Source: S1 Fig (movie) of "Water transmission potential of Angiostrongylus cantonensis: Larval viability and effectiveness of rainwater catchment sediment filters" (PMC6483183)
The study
The authors drown wild-caught, non-native slugs and snails from Hawaiʻi Island, whole or minced, in tubes of water. They examine the water for larvae of the rat lungworm A. cantonensis, a parasitic nematode, and test how long larvae live and whether household water filters stop them.

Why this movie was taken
It belongs to the test of several gastropod species drowned in rainwater. Water samples of 5 mL, drawn 24 and 48 h after drowning, were kept in petri dishes and inspected repeatedly over the following days. The movie shows one field of such a sample. The hosts were naturally infected, so other nematode species may be present. No stain or fluorescent marker is described; the view is transmitted light through a compound microscope with a digital eyepiece camera (videos were taken at 40X total magnification). Host species, whole or minced treatment, day of filming, frame interval and scale are not given for this clip. Single panel, 109 frames, no clock or scale bar.

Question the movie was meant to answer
What nematode larvae, if any, are in the water sample, how do they compare in size and form, and do they move?

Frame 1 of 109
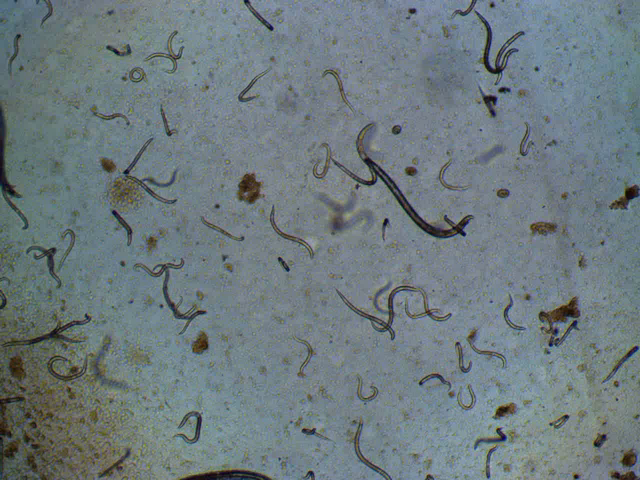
This water sample holds a crowded, mixed community of nematodes released from, or living on, a drowned slug or snail. From other work, *Angiostrongylus cantonensis* adults live in rats, which shed first-stage larvae in faeces; gastropods take these up, and the larvae moult twice in their tissues to the infective third stage. When the host drowns, larvae can escape into water, a possible route to people drinking from catchment tanks.

Each worm is a pressurised tube in a flexible cuticle. Longitudinal muscles on its dorsal and ventral sides contract alternately, bending the body in waves. The movie asks which worms still do this, and whether their forms suggest one species or several.

The worms clearly differ in size: dozens of small, slender ones surround a few much longer, thicker ones, including the large worm near the centre. The size range probably reflects several stages or species, perhaps including free-living nematodes feeding on bacteria in the decaying host material, whose brown clumps and fine particles lie around them. Size alone cannot identify *A. cantonensis*. Many bodies are curved, hooked or coiled, and a few are nearly straight; such postures suit active bending, but one frame cannot separate live worms from dead ones.

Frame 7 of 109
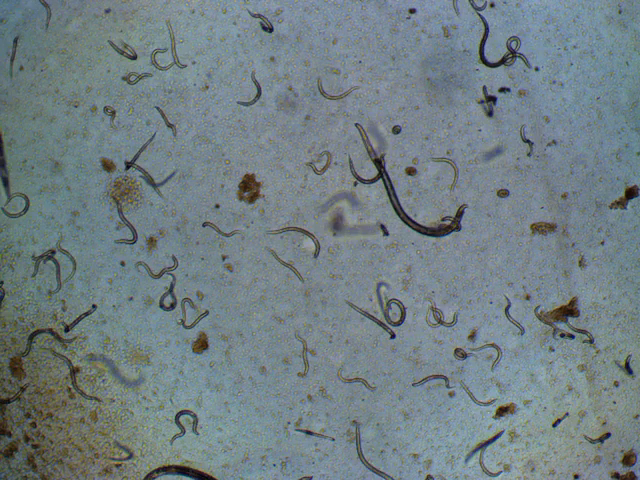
Most of these worms are alive: they bend and re-bend while the debris clumps among them stay put, so their own muscles, not water flow, must drive the motion. The slimmer worm crossing the large central one shows the alternation well, as its free end hooks one way, arches the other way, then hooks back. Opposing muscle bands are probably contracting in turn against the pressurised body. Several others wind into tight loops. In other work, S- and Q-shaped swimming is used to recognise *A. cantonensis* third-stage larvae (PMC8998099), but other nematodes coil too.

The central worm straightens its upper end while the rest of its body keeps a broad curve. Many small worms thrash with little net travel, probably because open water gives them little to push against. The large worm at the lower edge keeps its arch while shifting along the edge, so the big bodies change shape less than the small ones here; stillness would not prove death.

One correction: some apparently short worms were tilted, since a stubby one below the centre lengthened into a slender worm, so the size range was partly overstated.

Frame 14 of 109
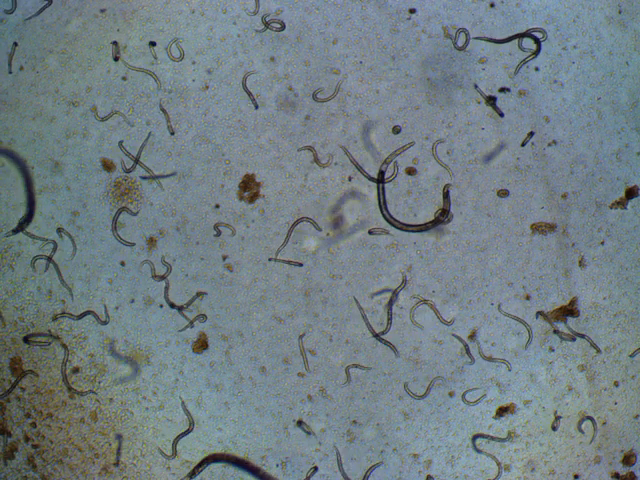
The large central worm makes one slow, sustained bend while the small worms around it reverse their curves repeatedly. Its upper end swings from one side, through upright, to the other, and the body closes from an open hook into a U, so the muscles along the inner side have probably shortened over much of its length. That end is paler than the body behind it, perhaps because a clear pharynx gives way to a granule-filled intestine; if so, it is the head, and the sweep may be searching. A small worm stays looped around the other end, probably just entangled.

The small worm above and left of it flips between arch and trough but hardly travels, supporting the earlier idea that thrashing in open water gives little propulsion. In *C. elegans*, swimming in thin fluid also uses bends longer than the body (PMC4277086), so whole-body flips like these are expected of a live nematode in water. Another large worm reaches farther in at the left edge, and the one at the bottom edge straightens and arches again, so large forms are also alive.

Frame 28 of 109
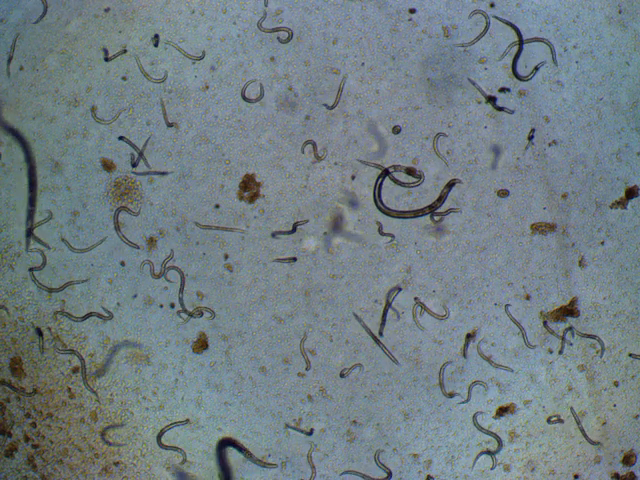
The large central worm is shifting its bend along the body, tightening one region while relaxing another. Its paler end sweeps over and curls inward into a hook while the opposite arm opens outward, so inner-side muscles are probably shortening near the pale end as those at the far end let go. The repeated sweeps of that end fit searching but do not prove it is the head. The small worm looped around the far end now lies loosely beside it, which supports chance entanglement.

Other thick worms are active too: the one at the left edge swings its free end out and back, and the one at the bottom folds into a hairpin. The sturdy one at upper right, only about half as long as the central worm and so of intermediate size, forms an S, with opposite sides contracted in different regions at once.

Beside the granular clump, a small worm goes from C-shaped to nearly straight and back while one end stays at the clump, perhaps stuck or feeding. A zigzag worm nearby tightens from a U to a narrower U and then spreads into a W without leaving its place, so it bends actively but gains no ground.

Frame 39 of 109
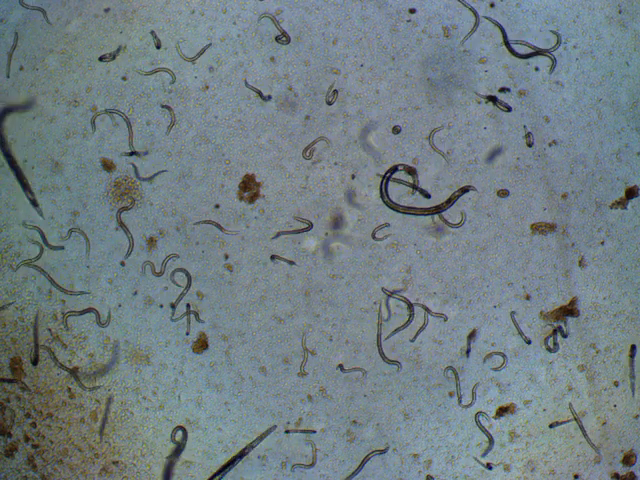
The large worms make whole-body changes of bend, while the small ones keep reversing theirs. The one at the lower edge unfolds its hairpin and for a few frames lies in view along almost its whole length, flattened into a long arch; its middle then sinks out of view as one arm rises on either side. The continuous body shows that both arms belong to it, so it has turned from arch to trough, and the muscle band that had been stretched has probably become the shortened one. One arm is out of focus, and a small worm now loops across it. The left-edge worm draws its tapered end away from the small worms and kinks sharply farther back, and the upper-right one relaxes its S into a shallow wave.

The central worm mostly holds its hook, opening its far arm only slightly, while the slim worm inside it rearranges. Holding a bend takes little movement, so this is probably a pause.

Below it, a worm that was nearly rod-straight now curves and hooks one end, so straightness did not mean death. The worm at the granular clump still pivots from one end, supporting attachment, but shows no clear feeding. The zigzag worm below changes less than before, lowering one arm, while its neighbour winds into a ring.

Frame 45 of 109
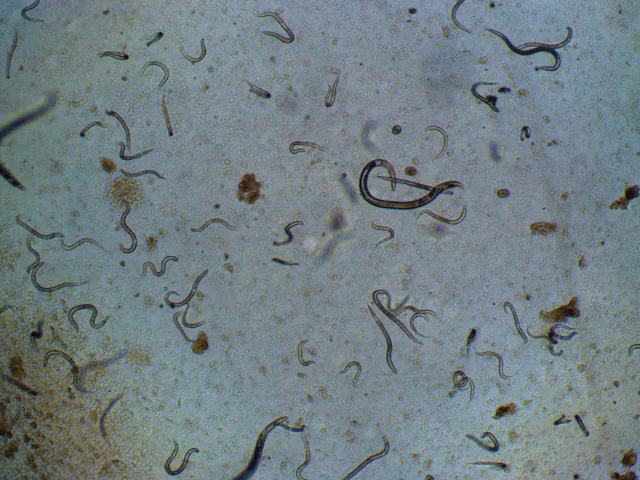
The worms' bends keep changing place along their bodies, showing that different stretches of muscle contract and relax at different times. Beside the zigzag worm, which has now become nearly still, its neighbour opens the ring at its upper end into a hook, then straightens there while its lower end curls. The body can be followed from tip to tip, so this is one animal; a wave may have passed along it, or separate regions may have switched.

The central worm slides slightly toward the left-edge worm, uncovering a stationary brown particle, then mostly holds still. Its pale end now hangs inside a wider hook; the slim worm crossing it makes the loop look closed. The left-edge worm swings a broad bend through the field, then straightens its upper arm outward.

The worm at the granular clump deepens its S with one end still there, again fitting attachment.

The lower-edge worm ends its trough: the out-of-focus arm sinks out of view, freeing the small worm that had looped across it, which now bends into a U. The arm that remains first lifts its tip upward, then curves back the other way into a shallow S.

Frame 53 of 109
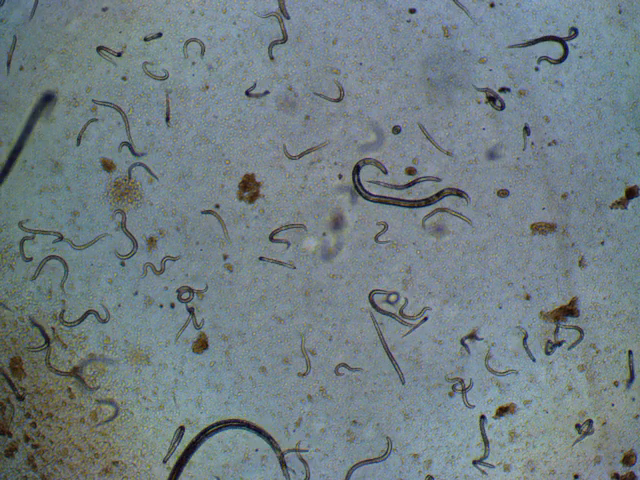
The large worms are changing bend over long stretches of body while the small ones keep flexing locally. The lower-edge worm brings far more of itself into view and arches broadly, its leading end curling back down. Its crest now lies farther from that end, so contraction of the inner-side muscles has probably spread along the body, although sliding of the whole worm could contribute. The left-edge worm hooks, then straightens again, and the upper-right one closes its shallow wave into a deep bend.

The central worm mostly holds its hook while the slim worm crossing it becomes wavy. Below it, one worm stiffens into a rod as a small companion winds into a tight ring. The zigzag worm still barely moves, but its neighbour remakes its ring, showing that coiling is reversible.

The worm at the granular clump reverses its curve and its near end shifts to the margin, weakening the case for firm attachment.

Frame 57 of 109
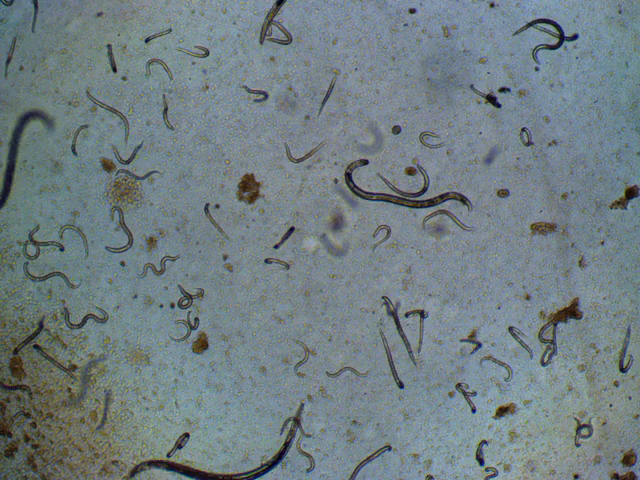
The lower-edge worm now reverses its bend: its leading part first flattens and stretches forward, then the visible body turns from arch to trough and its tapered end lifts. The inner-side muscles of the arch have probably relaxed while the opposite band shortened. This repeats the arch-to-trough turn it made earlier, now with most of the body in view; small worms lying across the tip may just be tangled there.

The left-edge worm curls its straight end into a hook, while the central worm slightly opens its own. The slim worm crossing the central one bends from a wave into a U. Below, a looped worm narrows to a hairpin and then straightens beside the rod-like one, which hardly changes. The zigzag worm remains almost still. Its ringed neighbour keeps a small tight loop with both ends free, and two more small worms lie tangled just beyond it.

At the top edge, the tip of another large worm reaches in across a small worm already there.

A curved worm left of the central one shortens to a stub, probably by tilting out of view.

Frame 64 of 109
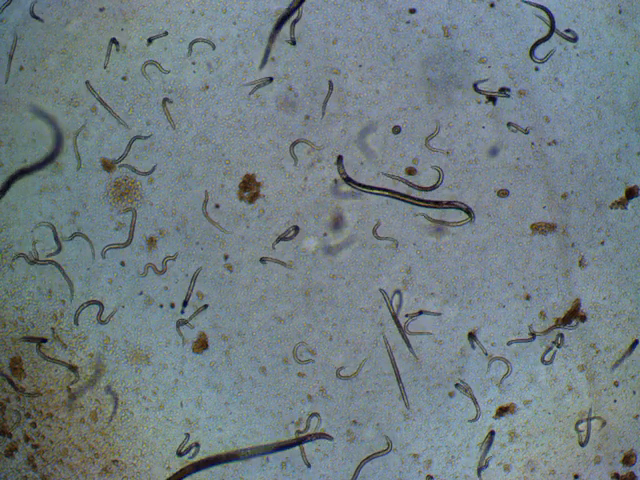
The muscles of the large central worm let go of the bend they had held for so long: its hooked end lifts and unrolls over several frames until most of the trunk lies nearly straight, so the earlier stillness was a pause. The slim worm beside it runs a full cycle meanwhile, going from trough to arch over the brown particle and back to trough, which fits alternating contraction of opposing muscle bands with little net travel.

The other large worms are also working. The left-edge one swings through several hooks and reversals, and the lower-edge one opens its trough gradually and is nearly straight at the end. That last step looks abrupt, but almost every worm shifts strongly in it, so a longer gap between frames is likelier than a sudden contraction. The large worm at the top edge draws back and then pushes farther in, a small worm alongside it.

The lower worm at the granular clump opens its hook steadily, its near end staying at the margin. Above the zigzag worm's still body nothing is gained, but its ringed neighbour unwinds into a rod while the two tangled worms beyond stay bent.

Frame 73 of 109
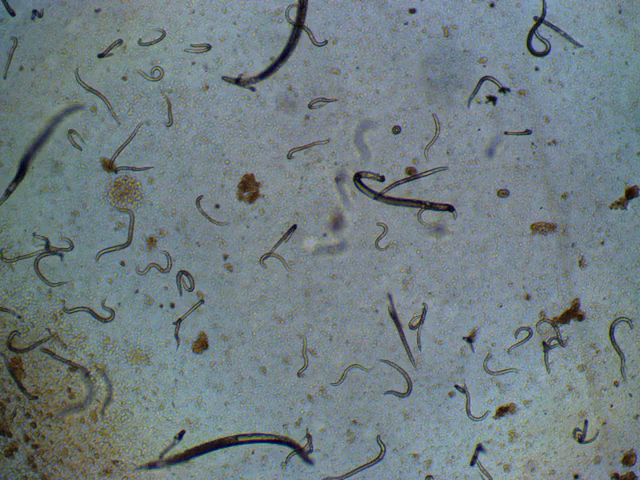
The zigzag worm takes up bending again after a long lull: its end farther from the granular clump lifts and then curls over, replacing tight kinks with a broad hook. The rod-like worm below the central one also bends into a hook late in the interval. Both were probably pausing, so a brief look would undercount living worms.

The central worm rebuilds a bend, this time at its upper end, which curls over and tightens steadily while the trunk stays nearly straight. Inner-side muscles there are probably contracting locally. The large worm at the top instead swings back and forth several times.

The lower-edge worm arches, flattens and arches again, bringing both tapered ends into view. Its whole body is nearly three times as long as a small worm lying straight, too large a gap for tilt alone, supporting distinct stages or species. A pale mid-body stretch may mark a less granular part of the gut or gonad, but does not identify it.

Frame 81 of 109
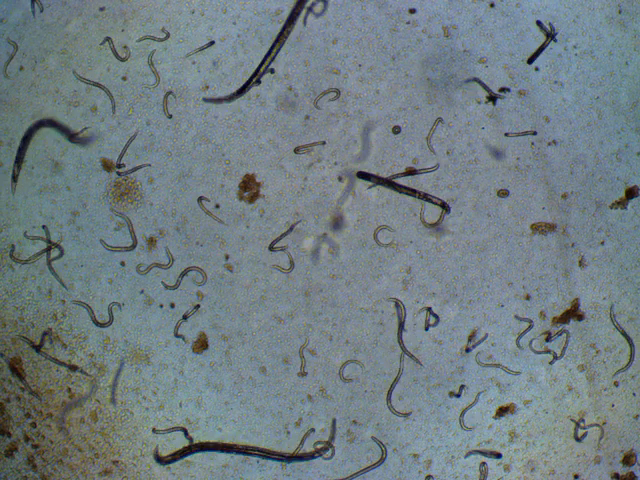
The worms are bending in three dimensions, so some that look straighter have probably turned their bends out of the viewing plane. The central worm holds its hook, then appears in the next frame as a short, blunt-ended rod. Its trunk has gained almost no length, so the hooked part is probably pointing toward or away from us rather than unrolled. The looped upper-right worm narrows and then collapses similarly into a short, dark rod.

Other worms do change bend in view. The ring beside the zigzag worm opens into a rod, then recurves through a U into an S, again showing reversible coiling. The top worm hooks downward, straightens and flicks its tip outward again. The left-edge worm bends over and draws its other tapered end into view, while the lower-edge one steepens its arch before flattening.

Many postures change together after a lull. Across the movie, the amount of change rises and falls together in every part of the field, so frames are probably unevenly spaced in time and such bursts need no coordination between worms. The zigzag worm moves little.

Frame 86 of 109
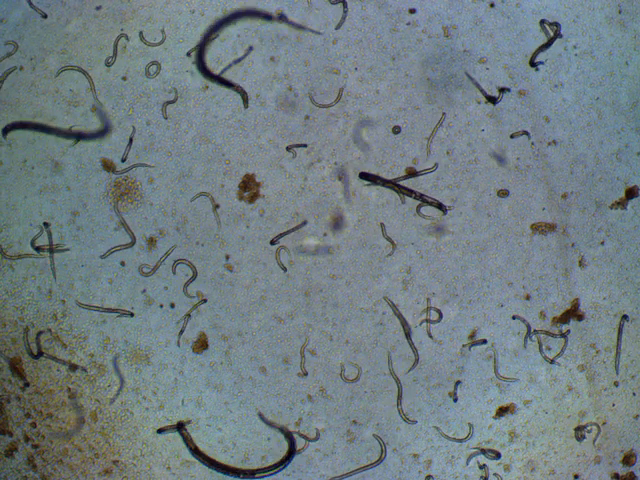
The large worms keep bending strongly, with one long stretch of body reversing at a time. The lower-edge worm passes from a shallow arch through flat to trough, and then deepens into a U. The muscle band that had shortened along the arch has probably relaxed while the opposite one contracts, repeating the earlier reversals and so supporting true alternation. The top worm first curls its tip, then swings it down and slides into view as a broad C, so it probably pulled its body along as well as bending.

The left-edge worm reverses the bend near its free end, goes through an S, then hooks that end upward. That end stays out of focus, which fits motion in depth, while its other, pointed end curls at the field's edge. With both ends in view, the dark body that appears above it at the left edge must be another large worm.

The upper-right worm's dark rod opens into a bent body again, supporting tilting rather than contraction. The central worm remains a short rod, without showing whether it is paused or still pointing in depth.

Among the small worms, the zigzag one straightens one arm while keeping its other end hooked, and its neighbour closes into a loop and reopens.

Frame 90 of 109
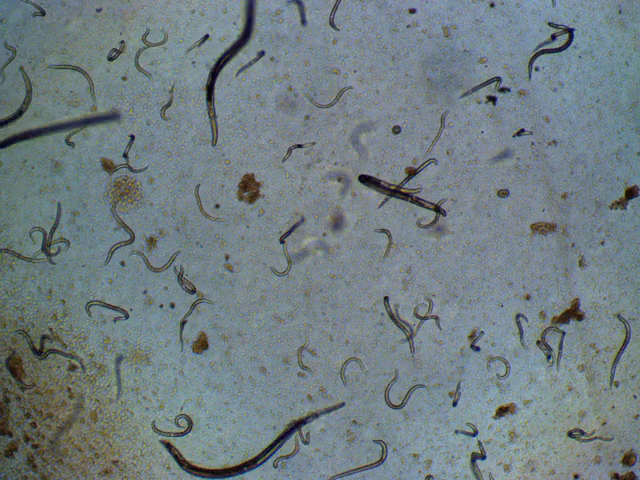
The large worms are releasing deep bends. The lower-edge worm opens its U steadily as one arm swings outward into a long shallow curve. The muscles inside the bend have probably relaxed, with the worm's pressurised body and elastic cuticle helping it straighten. The top worm first reverses from a C into an opposite-facing hook, then unrolls into a gentle S. Its now-hidden end was drawn to a fine point while the visible one is blunter and paler at the tip, so the visible end may be the head.

The left-edge worm straightens to a rod and slides its pointed end out of the field, while the second large worm beside it pushes in and raises a tapered, sharply focused end.

Small worms complete tighter cycles: one below the centre curls from a wave into a closed loop, holds it, then opens to a U. Beneath the granular clump, one worm unrolls while its neighbour coils. The central worm stays rod-like. Bursts of change around a quiet stretch again fit uneven frame timing.

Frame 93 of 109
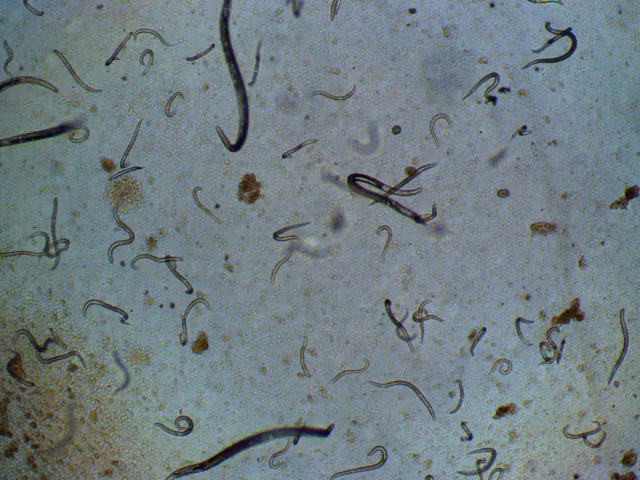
The large worms are reversing and redistributing their bends again. The lower-edge worm goes from trough through a shallow S to arch, its leading tip turning up at the end; the muscle band that had been stretched has probably now shortened along much of the body. The top worm passes through C and straight shapes, then quickly hooks its presumed head back on itself. That may be searching, but a tail could hook the same way.

The central worm's rod opens into a hairpin, with one arm lying back along the trunk. The rod's blunt "end" was therefore the hairpin's turn, supporting the idea that the hook was hidden by orientation; the worm probably rolled enough to separate the arms. The left-edge worm's tip instead bends out of focus and fades.

Of the small worms, the U below the central one reverses into a shallow arch, and the coil below the granular clump unwinds. A dark stub above that clump lengthens into a slender worm, again showing that tilt distorts apparent size.

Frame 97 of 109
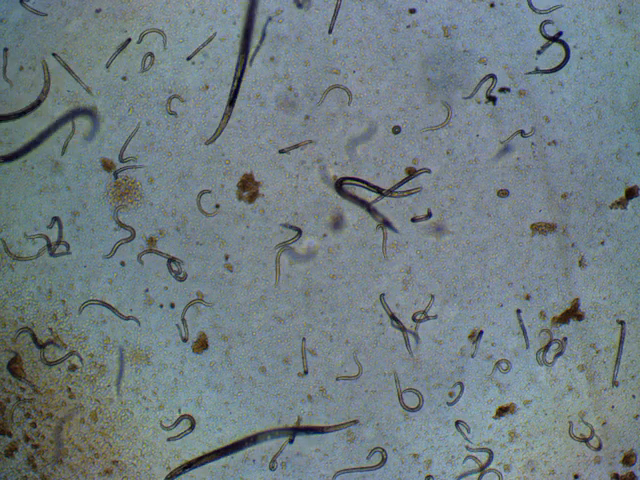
The worms continue to swap which side of the body is shortened, and the two large worms at the left edge bend independently. The upper one passes steadily from arch through nearly straight to trough, ending as an upturned J with a sharply focused tapered tip. The lower one first reaches outward, then curls its out-of-focus end down into a hook. They are separate animals, since both ends of the lower one had been in view when the upper one arrived, so their opposite bends need no split control of a single body.

The top worm holds its hook, then releases it and straightens into a pale, tapered end, probably as the inner-side muscles relax and the opposite band pulls. The lower-edge worm's upturned tip also unrolls, showing a finer taper. The central worm's hairpin opens only slightly.

Small worms run fuller cycles: one below the centre goes from arch through S to trough, then keeps tightening into a closed loop, while the worm below the granular clump winds into a tight coil. Both arrive there progressively, suggesting sustained contraction along one side.

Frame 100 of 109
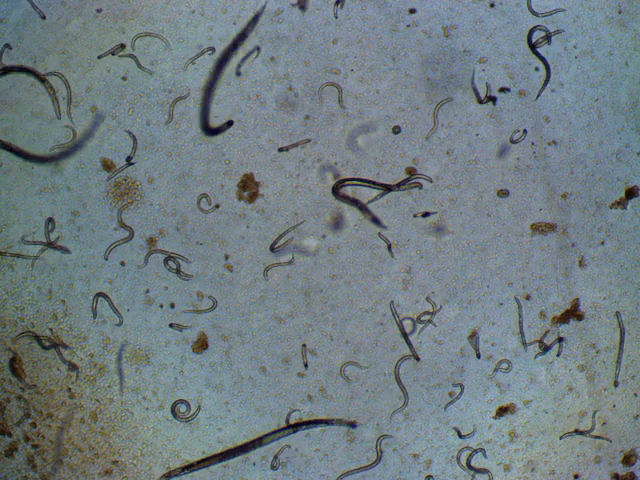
The worms keep alternating which side is contracted. At the left edge, the upper large worm goes from upturned J through an S to a down-curving arch, suggesting that the bend shifted along its body. The lower large worm keeps its hook, letting the tip hang farther, then appears as a trough in the last frame. The two reverse in opposite directions and belong to different bodies; the shared final jump, seen across the whole field, is better explained by a longer gap between frames than by sudden contraction.

The top worm swings steeply downward, then hooks its leading end while its finely pointed rear slides into view, so it probably moved forward as well as bent. The central worm holds its hairpin.

Small worms show coiling in both directions: the loop below the central worm tightens, then unrolls into an S, while one near the lower-edge worm opens from a hook into an S and then winds into a tight spiral.

Correction: the top worm's "pale" tip now looks dark, so its tone depends on tilt and is weak evidence for a head.

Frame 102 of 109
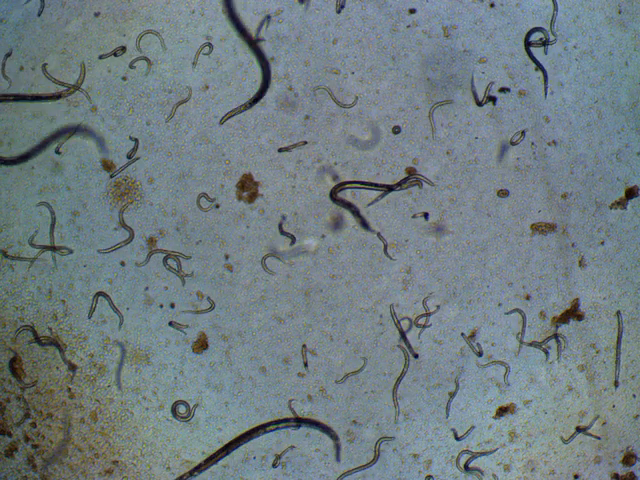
The large worms are again exchanging the contracted side of the body. The two at the left edge change little at first, then both appear reversed in the last frame: the upper from arch to upturned J, the lower from trough to an arch with a blurred, downturned tip. No intermediate shape is seen, and the rest of the field jumps too, so a longer gap between frames probably hides the passage; two neighbours reversing together need not be coordinated.

The top worm's hook opens and its leading end swings to the opposite side through an S, ending as a broad reverse bend, probably as one muscle band relaxes and the other shortens. The lower-edge worm instead curls its leading end down steadily, deepening its arch.

The central worm holds its hairpin. Around it, an arched small worm turns into a shallow S and a looped one unwinds into a wave, while the spiral near the lower-edge worm tightens.

Correction: the top worm's fine rear has slipped back out of view without any lasting advance of the front, so its earlier forward movement is doubtful.

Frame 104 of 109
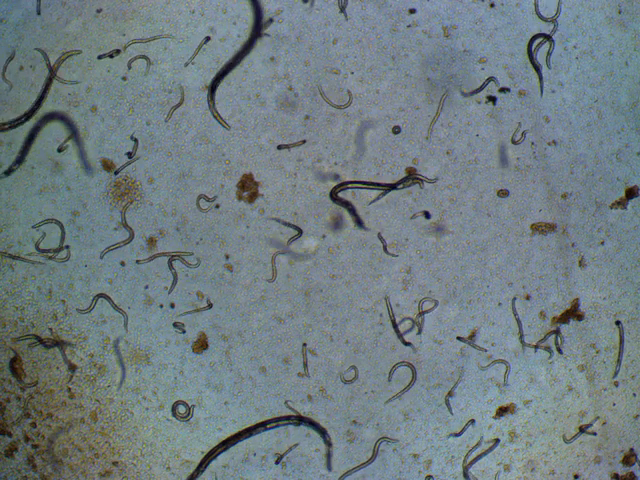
The large worms' bends are travelling along their bodies, most clearly in the top worm. Its sideways crest shifts steadily away from the visible tip as an opposite bend grows in behind it, while the tip stays almost in place. This fits contraction passing from one stretch of muscle to the next. In *C. elegans* such waves run from head to tail during crawling (PMC4277086), so this modestly supports the visible end being the head, although so brief a sequence cannot settle it.

At the left edge, the upper large worm swings up through a trough into an S, and the lower one steepens into a tall arch, each on its own course. The lower-edge worm curls its tip down further.

Small worms below the centre tighten progressively, one wave closing into a ring and another into a hook. A looped worm beneath the granular clump opens instead, as does an arched one higher up. The spiral and the central hairpin mostly hold.

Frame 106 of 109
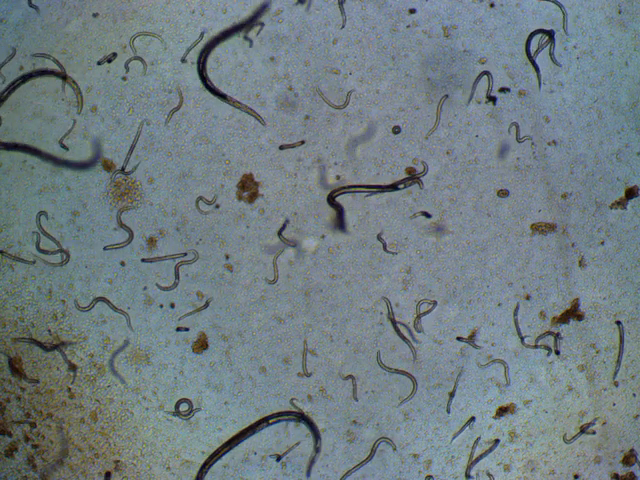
The top worm's bend keeps travelling away from its visible tip: the crest shifts farther back as the leading stretch straightens and swings outward, turning the S into a broad C. This continues the earlier pattern, so contraction is probably still passing from one stretch of muscle to the next, modestly supporting the visible end as the head.

The two large worms at the left edge both reverse within a single step: the upper from S to arch, the lower from tall arch to trough. Both tips then curl further, the lower one upward and out of focus. As they are separate animals and most of the field changes in that step, a longer gap between frames probably makes the reversals look sudden and shared. The central worm's hairpin widens as its free arm blurs, probably by tilting in depth, while the lower-edge worm's tip curls inward.

Small worms mostly release bends: below the centre, the ring opens and the hook unrolls into an S, while the spiral loosens, freeing its ends. Above the granular clump, dark stubs become two slender worms, again fitting tilt.

